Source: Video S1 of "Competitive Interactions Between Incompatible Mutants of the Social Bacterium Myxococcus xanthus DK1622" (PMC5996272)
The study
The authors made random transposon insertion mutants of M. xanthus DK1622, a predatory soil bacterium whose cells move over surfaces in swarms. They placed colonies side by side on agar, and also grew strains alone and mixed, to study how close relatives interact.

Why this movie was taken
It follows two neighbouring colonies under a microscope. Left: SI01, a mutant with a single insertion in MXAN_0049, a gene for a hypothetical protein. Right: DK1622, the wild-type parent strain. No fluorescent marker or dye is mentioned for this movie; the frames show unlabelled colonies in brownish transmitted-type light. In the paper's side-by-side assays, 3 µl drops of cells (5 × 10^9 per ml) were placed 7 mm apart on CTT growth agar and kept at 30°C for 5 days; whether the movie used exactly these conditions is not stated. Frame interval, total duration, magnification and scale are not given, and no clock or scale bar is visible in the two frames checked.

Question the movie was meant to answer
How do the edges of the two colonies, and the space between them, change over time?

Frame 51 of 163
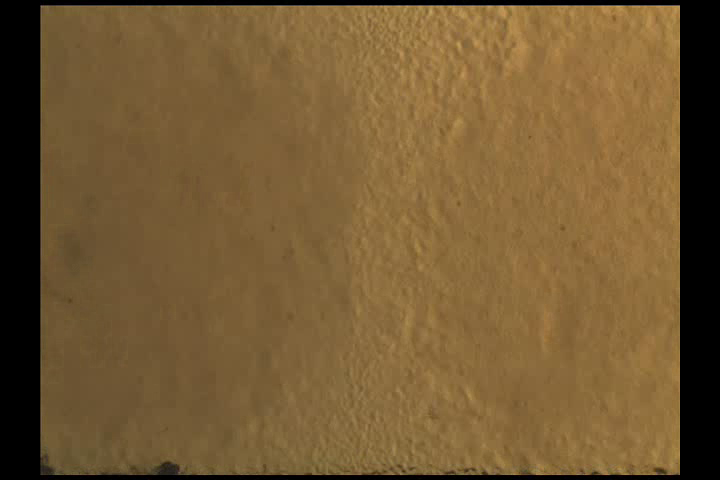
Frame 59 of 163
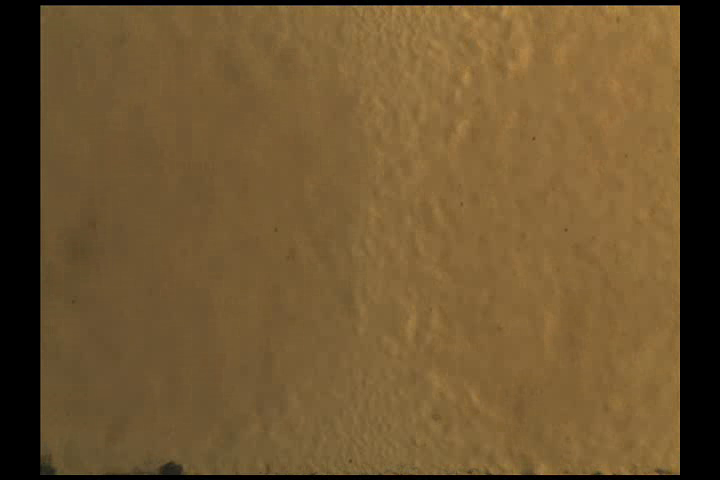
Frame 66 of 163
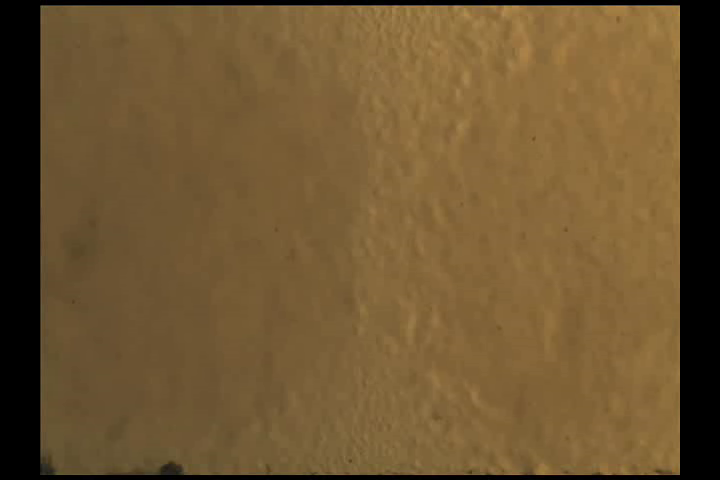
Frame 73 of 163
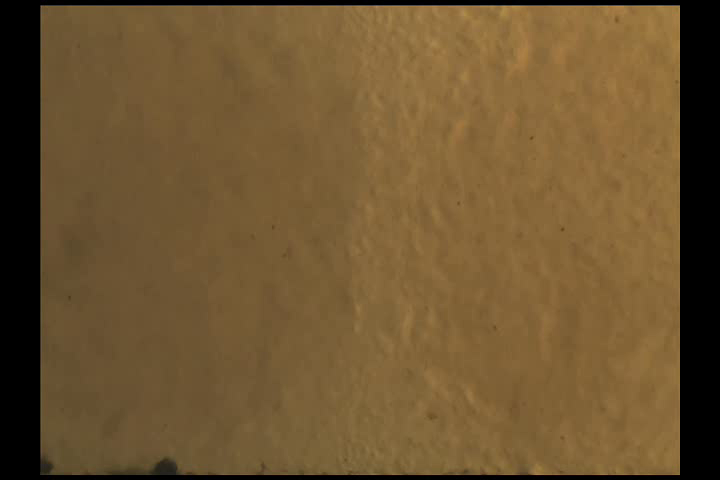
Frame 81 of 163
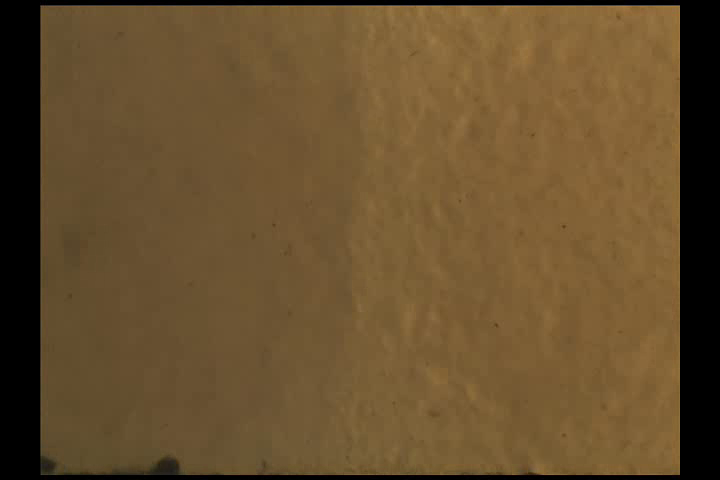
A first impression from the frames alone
The border line is set well before raised relief appears, then relief rises and levels off. Seen: SI01's dense edge stops by frame 51 on nearly the line where a bright rim and dark band appear at 97. The rim strengthens to 141 and is then steady, while its bends stay put relative to specks. Inference: exclusion of one layer from the other and construction of the ridge may be separate processes, with early restricted mixing followed by slow piling of blocked or damaged cells until supply or growth stops. Elapsed time is unknown, so order is firm but lag length is not.

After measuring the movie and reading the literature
Bacterial border is fixed before its ridge rises
In one movie, along about the middle half of the line between two bacterial colonies, the border reached its final position several images before a bright, ridge-like rim grew on it; the ends were set later.

Whether exclusion and ridge-building are separate processes cannot be tested with this movie: there is no height map, strain label, death stain, clock, replicate or self-self film. What can be checked is order, in one colony pair, and there the reader is right for the central part of the border only.

The file is about 25 held stills, with focus, exposure and framing changing at cuts. The named frames 51 and 97 both follow cuts. I registered 23 stills, divided the border into 11 bands and followed edge position and rim brightness.

In five bands, rows 130-290, the edge lies at its final line (within 9 px) in every still from 51; a sixth, row 330, is near but one tracker lost it twice. Counting all bands within 7 px, a narrow tracker gives 3 of 11 just before 51 (about chance), 6-9 of 11 during 51-88, 10 at 89-96, and 11 from 97. At the bottom, the dense mutant edge at 51 is not the future border; the straight line dominates only from 89-96. The top is unstable until 97.

Rim brightness in the centre is about 1 during 51-88, 2.4 at 89, 9.8 at 97, 32 at 134, and 45-48 in the last three stills. It dips at 119. Against displaced lines in the same still, the rim stands out in 0-2 bands through 96, in 5 of 11 at 97, and in all 11 from 134. A low early ridge may therefore be missed, and the start is not sharp everywhere. Focus is not the whole story: the good-texture still 51-58 has no rim, and speck contrast is poorest at 97. Lighting may exaggerate the steps.

The three bottom bands are late in both border and half-rise. This hints at timing by local contact, but the correlation weakens to 0.62 without them after texture normalisation, the delay varies from 6.6 to 11.4 stills, and a colony-wide trigger is a serious rival.

The likely biology is ordinary incompatibility: mixing is blocked on contact and cells thicken behind the line. The source says so in words, citing this movie. Its Figs 1, S1 and S2 show end points. PMC6627406 shows damaged cells for the same gene and loss of the boundary without wild-type type VI secretion, which supports contact-dependent killing but not two phases.

What is left as new is modest: a count of stills between a fixed line and a clear rim in the centre, and a hint of staggered timing. A clocked, fixed-focus, two-colour movie with height and death readouts would decide.

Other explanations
1. Imaging artefact: rim timing made by focus, lamp or compression. FOR: 51, 97, 104 and 141 follow cuts; stills 59-96 are soft; jump at 141 coincides with an exposure change. AGAINST: good-texture still 51-58 has no rim, speck contrast is worst when the rim first shows, 11 of 11 bands beat displaced lines from 134. Whole cause about 10%; distorting the onset and steps about 50%.
2. Uneven sampling makes the lag and plateau. FOR: no clock; the middle edge crept 319 to 329 px over eight stills then jumped to 352-365 px at 51. AGAINST: cannot reverse the order. About 50% that spacing is uneven.
3. Colony-wide trigger (drying, nutrient exhaustion, general thickening) rather than local contact. FOR: 11 of 11 bands rise between 89 and 97; normalised half-rise spans only 17.0-19.3; local delay is not constant. AGAINST: 3 of 3 bottom bands are late in both border and half-rise. About 40% as a contributor.
4. Thickness mismatch without killing. FOR: the early border is mostly a brightness step; SI01 gives far fewer colony-forming units at 48 h than wild type. AGAINST: self pairs merge and the ΔT6SS wild type makes no boundary, end-point images. About 10%.

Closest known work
Nearest: PMC5996272 (source, opened in parts): same movie, stop then protrude in words. Left as new: only the measured number of stills between fixed line and clear rim in the central bands, and the weaker hint of later timing at the ends.
PMC6627406 (opened): same gene deleted; damaged cells at the boundary, boundary lost without wild-type type VI secretion; 5-day end point, no dynamics in the parts read.
PMC3764213 (opened at passages): Proteus Dienes line, contact-dependent killing, stained dead cells 4 h after contact; no rim-growth measurement in the passages read.
PMC6880969 (opened at passages): Myxococcus borders scored at 5-6 days; no dynamics seen.
PMC12077131 (opened at passages): homologous toxin-immunity pairs, vague or distinct boundaries at end point.
PMC8187645, PMC8857193, PMC5562445: search openings only.

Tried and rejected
Treating 163 frames as independent times (repeated stills). Kymograph without registration (jitter mimics motion). Wide-window edge tracking in early stills (locks onto texture), hence the narrow tracker in a check. Displaced-line null pooled over all pre-97 stills (threshold 16.0, gives 0 of 11 bands at 97, 4 at 104, 11 from 141; stricter than the same-still null and also reported as evidence that onset at 97 is weak). Rim width as growth measure (no clear widening). Focus as sole cause. A fixed local delay (rejected: 6.6-11.4 stills).

